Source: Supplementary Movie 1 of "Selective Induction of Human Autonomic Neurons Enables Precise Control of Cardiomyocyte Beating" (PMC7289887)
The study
The authors treat human pluripotent stem cells stepwise with small compounds and BMP4 for 13 days, aiming at progenitors of the autonomic nervous system (sympathetic and parasympathetic). On day 13 the cells are dissociated, plated on poly-ornithine/laminin and kept in neuronal differentiation medium with neurotrophic factors.

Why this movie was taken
It follows the plated cells by time-lapse during days 19–22 of the procedure. The cells were infected with a lentivirus carrying GFP under the human Synapsin-1 promoter, used to visualise neurons. Left panel: phase contrast, all cells. Right panel: GFP fluorescence (green), shown as the matching view. Images were taken every 30 min on an inverted microscope; no clock or scale bar is visible in the first and last frames. The line is probably the human iPS line 201B7, but this is not stated for the movie. Whether this culture was on a plain dish or in the microtunnel device used elsewhere is also not stated.

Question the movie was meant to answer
What do the plated cells, and the Synapsin-1-GFP-labelled cells among them, do over these days in culture?

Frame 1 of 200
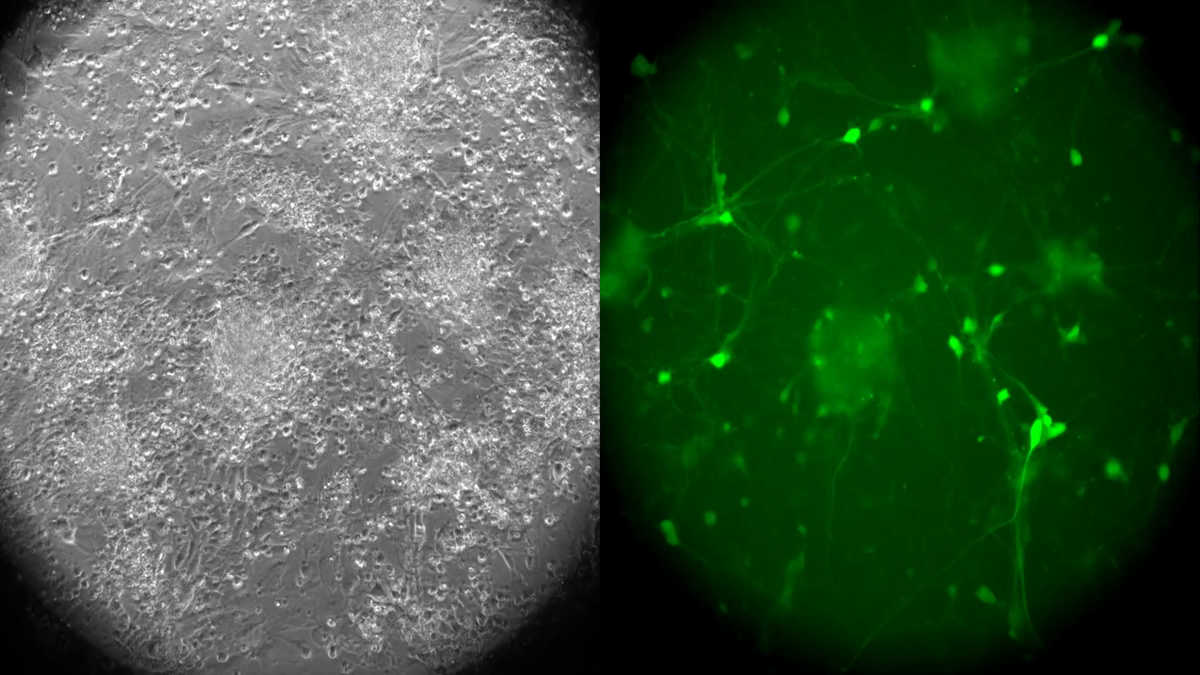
The culture is a mixed population descended from autonomic progenitors, about six days after replating on laminin, and some of its cells are already neurons. Autonomic neurons normally arise from neural crest, which BMP signals steer toward the autonomic fate. Young neurons then extend neurites by growth-cone crawling on integrin-binding laminin, neurotrophic factors support their survival and growth, and the cell bodies gather into ganglia. The Synapsin-1 promoter is active mainly in neurons, so GFP marks infected cells that have switched on this programme and fills both soma and neurites. It does not distinguish sympathetic from parasympathetic identity, and unlabelled cells may be uninfected, immature or non-neuronal.

The labelled neurons are sparse compared with the crowd in phase contrast, where small, bright, rounded cells sit over flat, spread cells, possibly glial or mesenchymal crest derivatives. Several neurons already carry long, branched neurites that reach toward other labelled cells, and some run together as bundles; contact alone does not show synapses. Dense mounds of cells coincide with diffuse GFP, probably from labelled cells out of focus within thick aggregates, though autofluorescence could contribute. These mounds resemble early ganglia. The movie can test whether neurons migrate into them, extend or retract neurites, or newly activate the reporter.

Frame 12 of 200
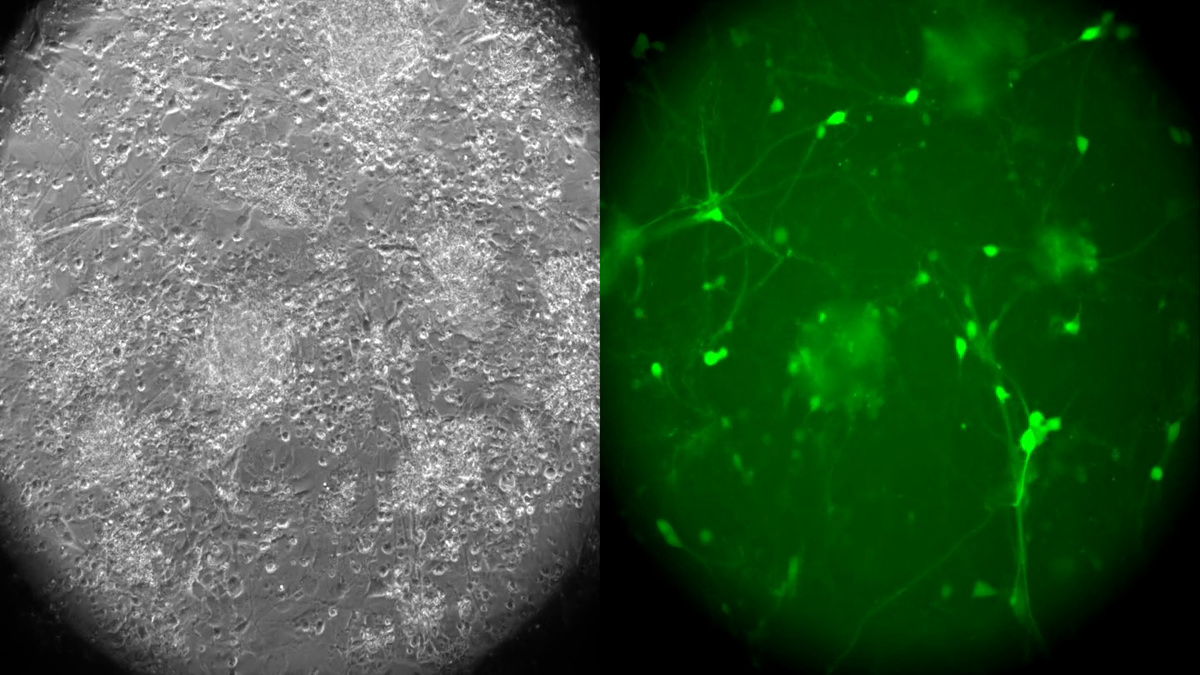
The neurons keep their long-range connections over these roughly three and a half hours while their cell bodies reposition, a sign that young somata are still mobile after neurites have formed. Beyond a small shift shared by the field, a fainter cell beside the soma on the upper neurite path closes onto it within about an hour. The soma then elongates, and by about three hours a second labelled body separates on its other side, onto a fine branch that runs down toward the hub neuron's lower neurites. This is probably one cell sliding past another. A swelling or a division cannot be excluded; sympathetic neuroblasts can divide while expressing neuronal genes.

In the brightest cluster, drawn-out somata become rounder and packed together, consistent with neurite tension and cell adhesion. The thick tract below them persists, while fine neurites rearrange and the one descending from the central mound fades. In phase contrast, small cells have left or detached from a patch below that mound, exposing flat cells. Compaction toward ganglion-like clusters is plausible, but entry of labelled neurons into a mound is not yet clear.

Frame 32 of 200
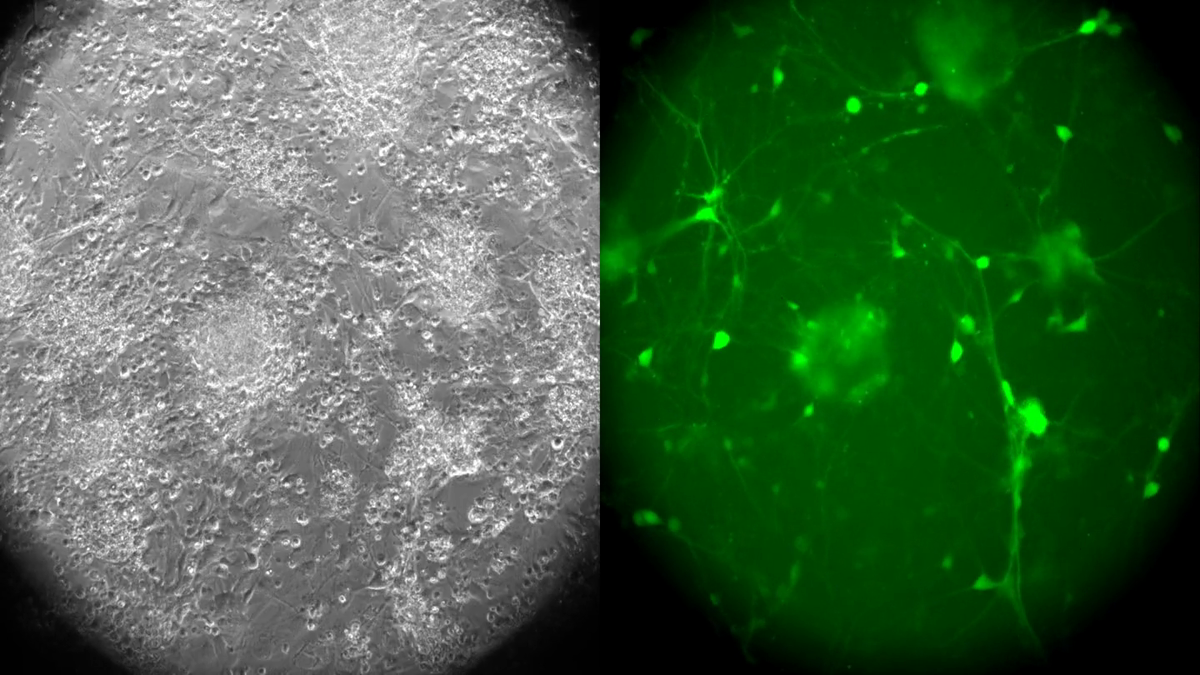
A labelled neuron migrates toward the hub while the network around it loosens in one place and tightens into a cable in another. Over these six and a half hours, the body that had separated from the upper soma travels down the fine branch to the hub's lower neurites, covering several soma lengths. It moves, pauses for about an hour and a half, then moves again with a drawn-out shape. Migrating neurons elsewhere advance in the same saltatory way, alternating leading-process extension and soma translocation (PMC7490296). The hub's long link to the upper pair thins and becomes beaded but stays traceable, while the nearer upper soma rounds up, which fits slackening or partial withdrawal of that cell's processes. The hub's lower looping branch rearranges.

Along the right-hand tract, separate processes become a straighter strand joining an upstream soma to the bright cluster, probably as neurites adhere to one another and come under tension. The cluster first loosens into distinct somata, then packs into a tight mass.

Unlabelled cells also rearrange. The central and lower-right mounds look more sharply bounded, and bare ground opens beside the latter. Small cells partly reoccupy the earlier cleared patch, so migration is likelier there than permanent cell loss. Adhesion and contraction could drive this compaction.

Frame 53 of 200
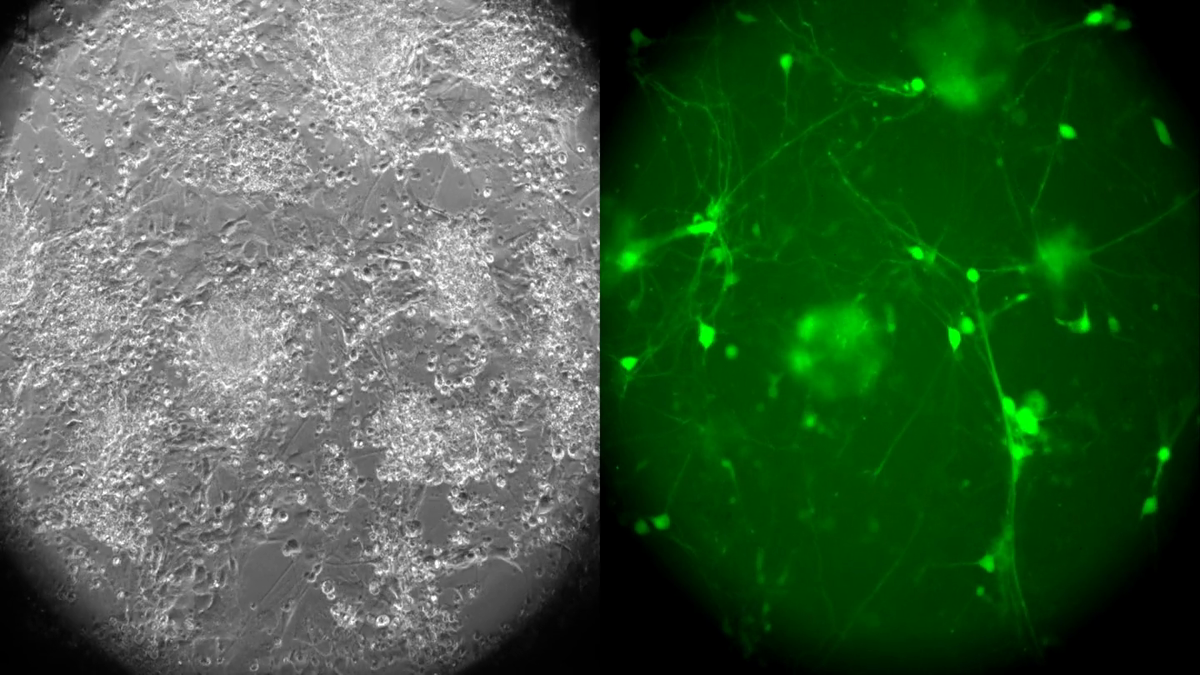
The neurons are extending and strengthening connections while the unlabelled population gathers into tighter islands. Over about seven hours, the hub's fine link toward the upper somata thickens and straightens. The node at the top of the right-hand tract carries a longer process on its far side and a thin new connection toward the neighbouring mound. This fits continued growth-cone exploration.

The rounded upper soma comes to sit beside the link instead of on it, then vanishes between two consecutive images, half an hour apart; the link survives and looks stronger at once. Detachment, with or without death, is therefore likelier than migration. A small labelled cell meanwhile joins the hub's thick tract, travels about three soma lengths along it in some three and a half hours and comes up against the hub soma. The drawn-out hub is thus probably two neighbouring cell bodies. At the other end of this tract another labelled soma brightens, through reporter accumulation, movement or focus. The bright cluster partly separates again, so its packing is reversible.

Below, the lower-right mound rounds up as wider bare areas open around the islands, supporting cell-cell adhesion and contraction.

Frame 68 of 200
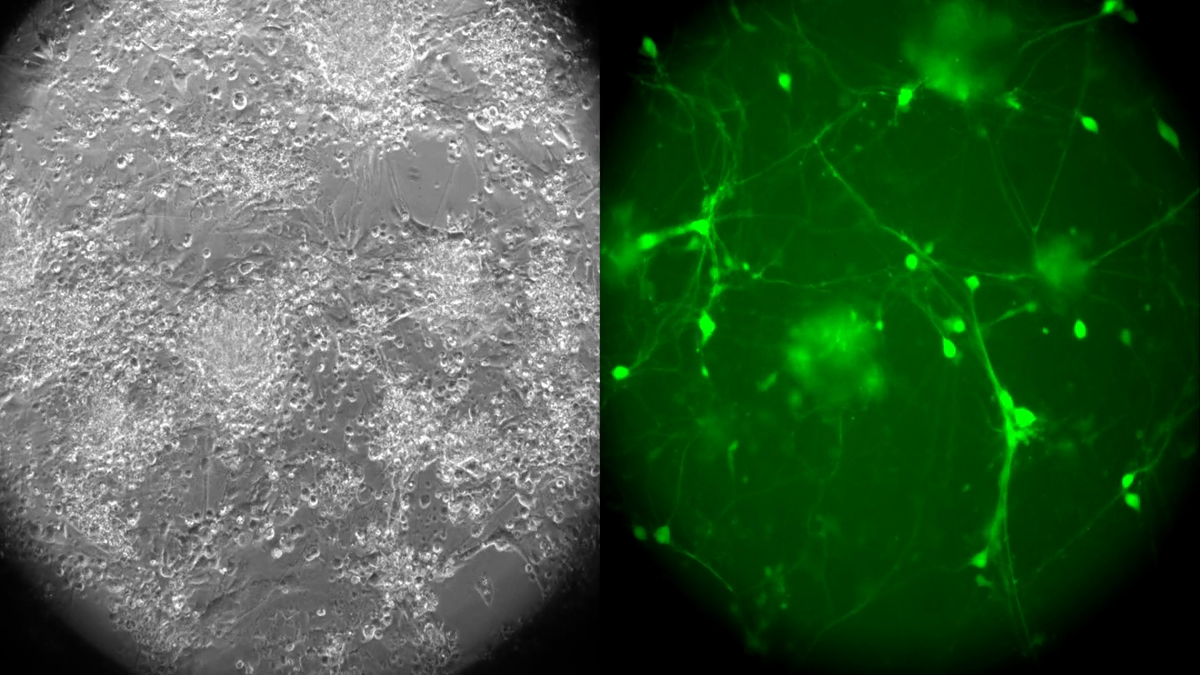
The neurons are joining separate neurite systems into a continuous network. Over five hours, the process growing up from a soma beside the right-hand tract straightens and reaches the hub neuron's long upper link, where the two now meet at a brightened, kinked junction. This fits growth-cone contact, adhesion and tension, although a synapse cannot be inferred. The long process of a neuron at the lower-left edge, faint at first, becomes a clear, straight cable.

Somata move with this wiring. Two labelled bodies near the far-right edge come together within about one and a half hours and stay paired, probably drawn by the process between them or migrating along it. The bright cluster repacks as the rounded soma bulging from it disappears within half an hour, either pulled in or detached. One neuron beside the right-hand mound instead rounds up and loses its visible neurites early, but persists.

Flat cells are exposed more widely below the upper mound, while the lower-right mound loosens and fragments, so its earlier compaction was not a steady course.

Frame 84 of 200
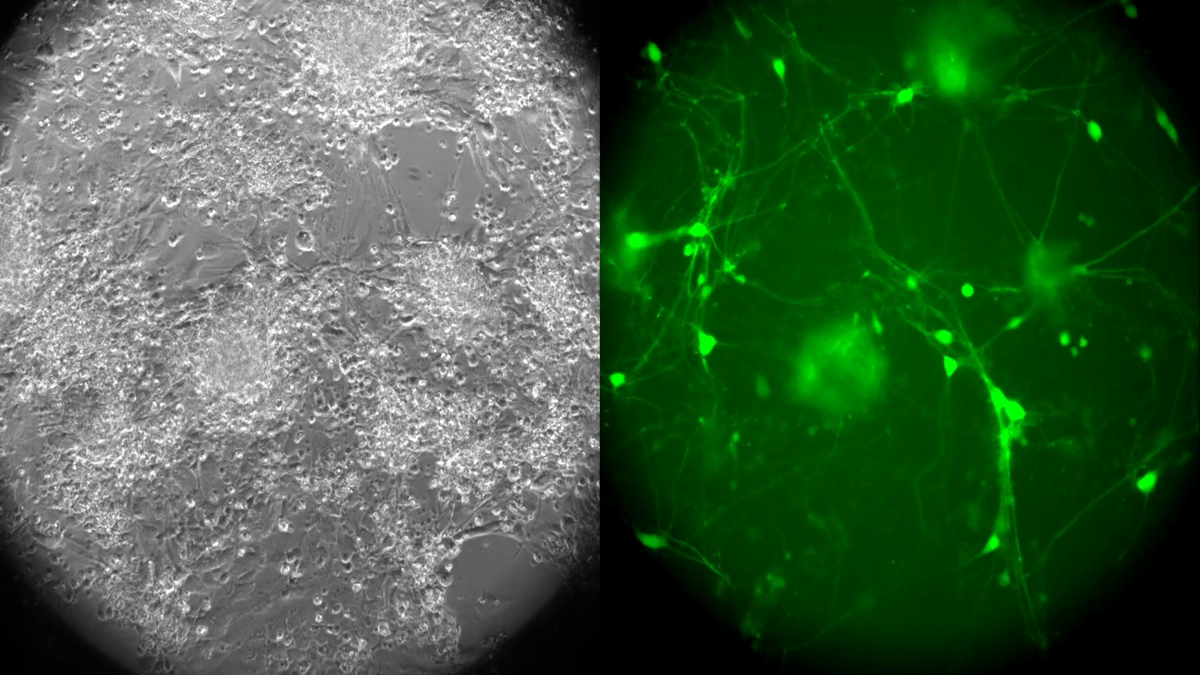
The neurons are bundling their neurites into a shared trunk while some cells drop out of the network. Over these five and a half hours, the strand from the hub's upper link and the right-hand tract become a near-continuous cable, probably because neurites zipper together through adhesion. The soma at the tract's old upper end rounds into a smooth sphere beside this cable and loses its visible attachments, suggesting retraction or early injury. The bright soma where the strands meet disappears within half an hour, leaving a dimmer body and fine processes at the branch point. Loss this fast favours detachment or death, although a move out of focus is possible.

The rounded neuron beside the right-hand mound, which I said persisted, breaks into two bright pieces within half an hour and several within an hour or so, so its earlier rounding was probably early apoptosis.

The far-right pair now reads as one body, probably by tight apposition or overlap. A fine neurite linking the upper and right-hand mounds becomes clearer. Flat cells are exposed more widely above the central mound, and the lower-right bare patch grows, so cells keep withdrawing into islands.

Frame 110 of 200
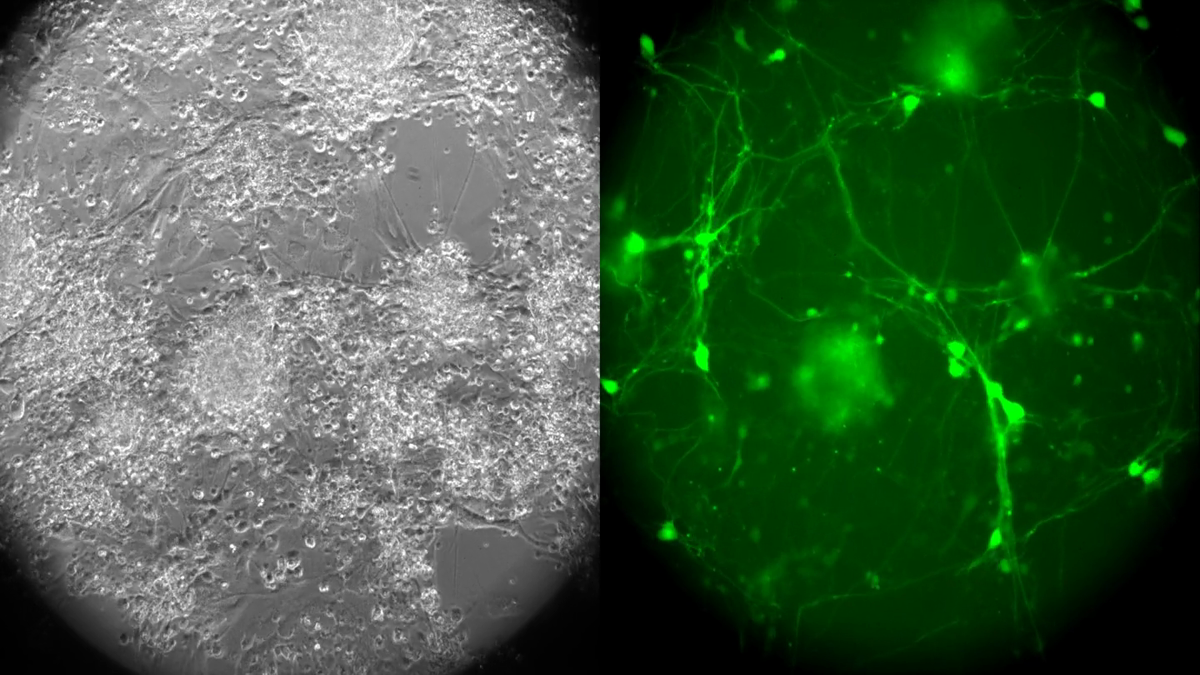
The neurons are consolidating their network by merging parallel neurites into fewer, thicker trunks. Over these eight and a half hours, separate strands between the hub region and the right-hand tract coalesce into a three-way junction with thickened arms. In cultured olfactory axons such zippering reflects shaft adhesion competing with axon tension (PMC5478281), and the same balance would fit here. The fascicle below the hub tightens too, and a long connection becomes clear between the lower end of the right-hand tract and the far-right neurons.

Somata keep moving along this scaffold. A small labelled neuron leaves the hub's side and travels along a long, fine neurite to a place above the central mound, several soma lengths away. Two bodies beside the tract come into contact, and the far-right body resolves into two again, supporting overlap rather than fusion. A labelled cell beside the right-hand mound comes to lie against its margin. The lower-left neuron rounds up while its long process frays, then loses it late, so an extended neurite can still be withdrawn. The smooth sphere dims and blurs late without vanishing, as expected of an injured cell losing its contents or lifting from the focal plane.

Around the upper clearing, cells withdraw further and the right-hand mound gains a sharper edge. Fine strands still span the gap, possibly neurites or cell processes under tension.

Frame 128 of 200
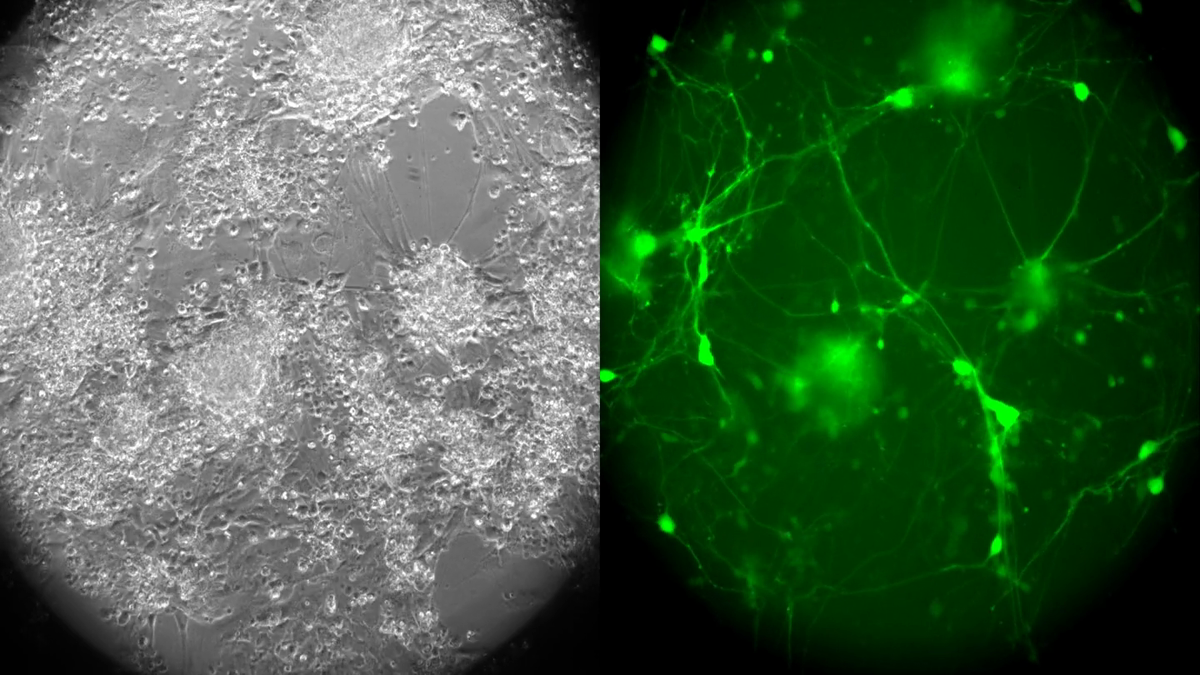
The neurons are redistributing tension through the network, with some connections drawn taut while others slacken or disappear. Over these six hours, the hub's link to the upper soma becomes nearly straight, and the strand descending toward the bright cluster now seems to cross it rather than form a clear three-way branch, so the junction I described as consolidated was still rearranging. Below it, several splayed processes give way to a slender, straight strand, through bundling or loss. The hub also loses short side branches while one straight process stands out.

Of the two touching bodies beside the tract, the lower becomes ring-like within about an hour, then shrinks over the next hour or two to remnants beside its neighbour, suggesting degeneration more than fusion. The neuron that had migrated to a place above the central mound elongates, then rounds up and becomes smaller. The far-right pair separates along its neurite.

The right-hand mound becomes denser, with labelled neurites converging on it more clearly and strands fanning across the widening clearing, as expected of a contracting, ganglion-like aggregate.

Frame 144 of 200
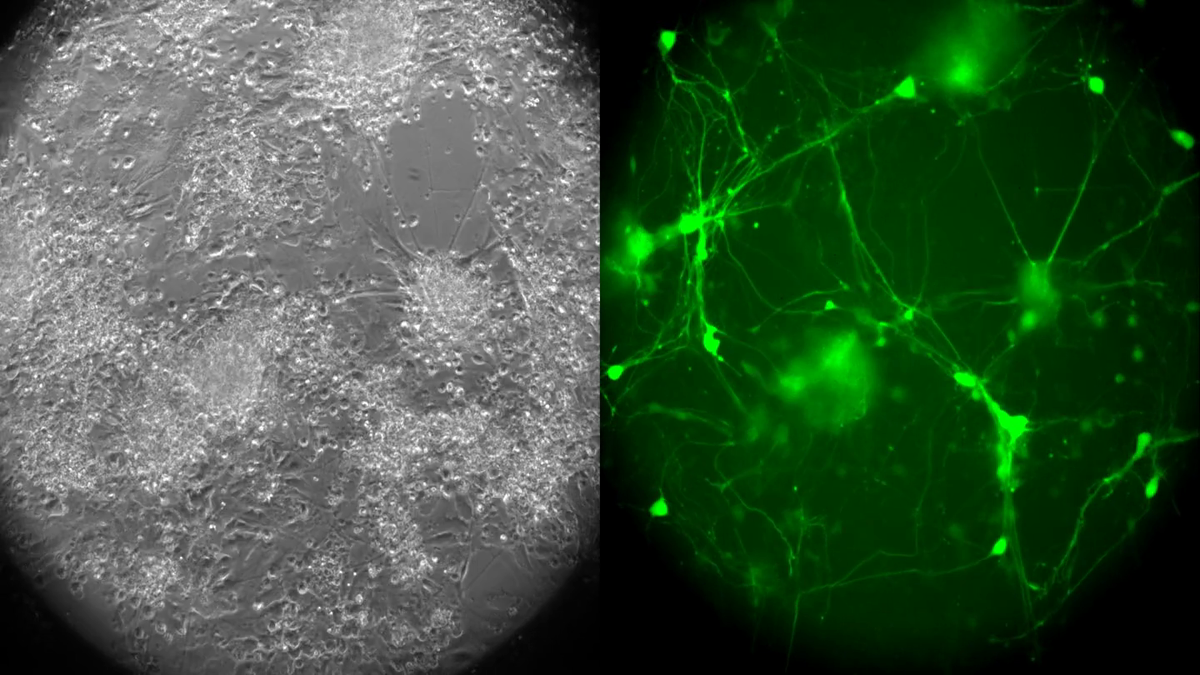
The neurons are pruning side processes and pulling long ones taut, while the right-hand mound draws in on itself. The curved neurite from the upper-right neuron to this mound becomes nearly straight within about an hour and stays so for most of these five and a half hours. Later a thin process tipped by a bulbous growth cone approaches from the cells beyond, crosses this neurite and extends into the bare gap. Both have counterparts in phase contrast, so at least some strands spanning the clearing, which I had left unidentified, are neurites. The straightening fits tension from the contracting mound, which becomes rounder as cells thin out beneath it.

The hub neuron's straight side process thins and bends but is still present. The thick tract below it resolves into several parallel strands, so this bundle is loosening rather than tightening further. The bright cluster keeps its connections and its length, and the far-right pair stays apart.

The lower-right bare patch shrinks as cells or their processes spread into it. Withdrawal into islands and recolonisation are therefore occurring side by side.

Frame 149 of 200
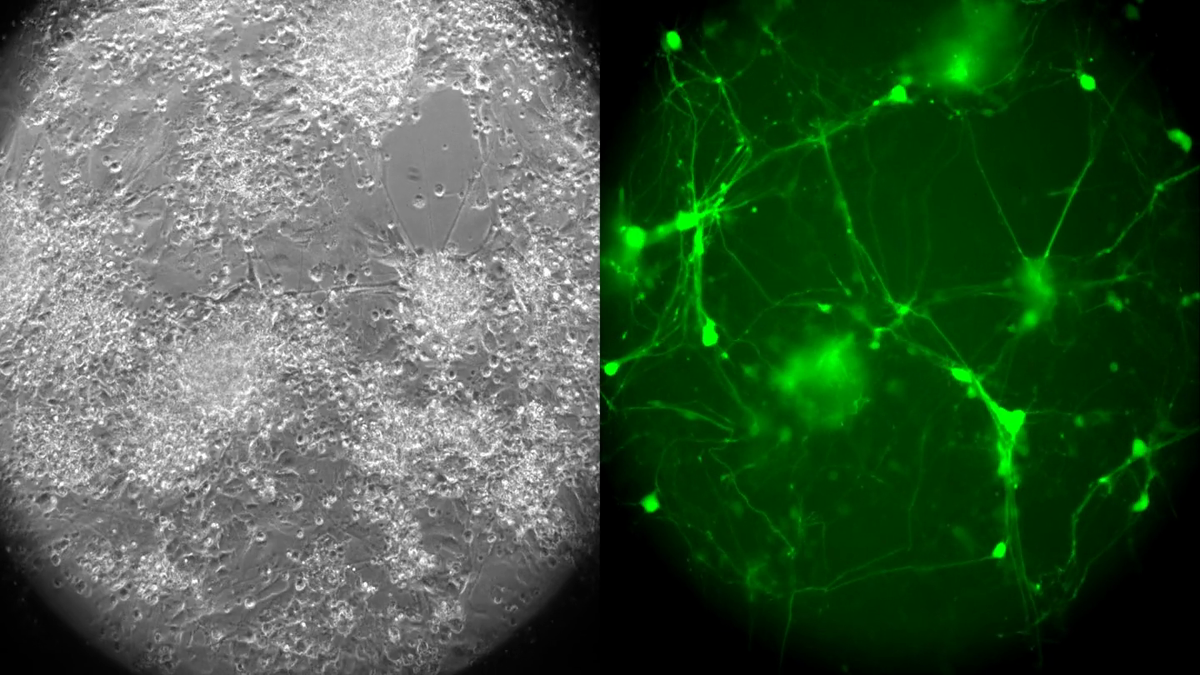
The neurons keep their main trunks over this hour and a half while a tentative process is withdrawn, so the network looks stable in outline and dynamic at its tips. The growth-cone-tipped process that had crossed the upper-right neurite into the bare gap is still fully extended an hour in, then shortens to a stub within half an hour in both GFP and phase contrast. It probably found no stable partner or foothold there, whereas the neurite it crossed still runs tautly into the right-hand mound, with a slight bend higher up.

A strand between the central and right-hand mounds becomes clearer and straighter in phase contrast, as cells above the central mound thin out around it. It could be a neurite bundle or an elongated cell drawn tight between contracting aggregates; it lacks an equally distinct GFP counterpart, so its identity is uncertain. The soma at the lower end of the hub's tract becomes smoother and more drop-shaped, while the bright cluster and far-right pair hold their arrangement. In the lower-right patch, flat cells have spread over most of the former bare ground.

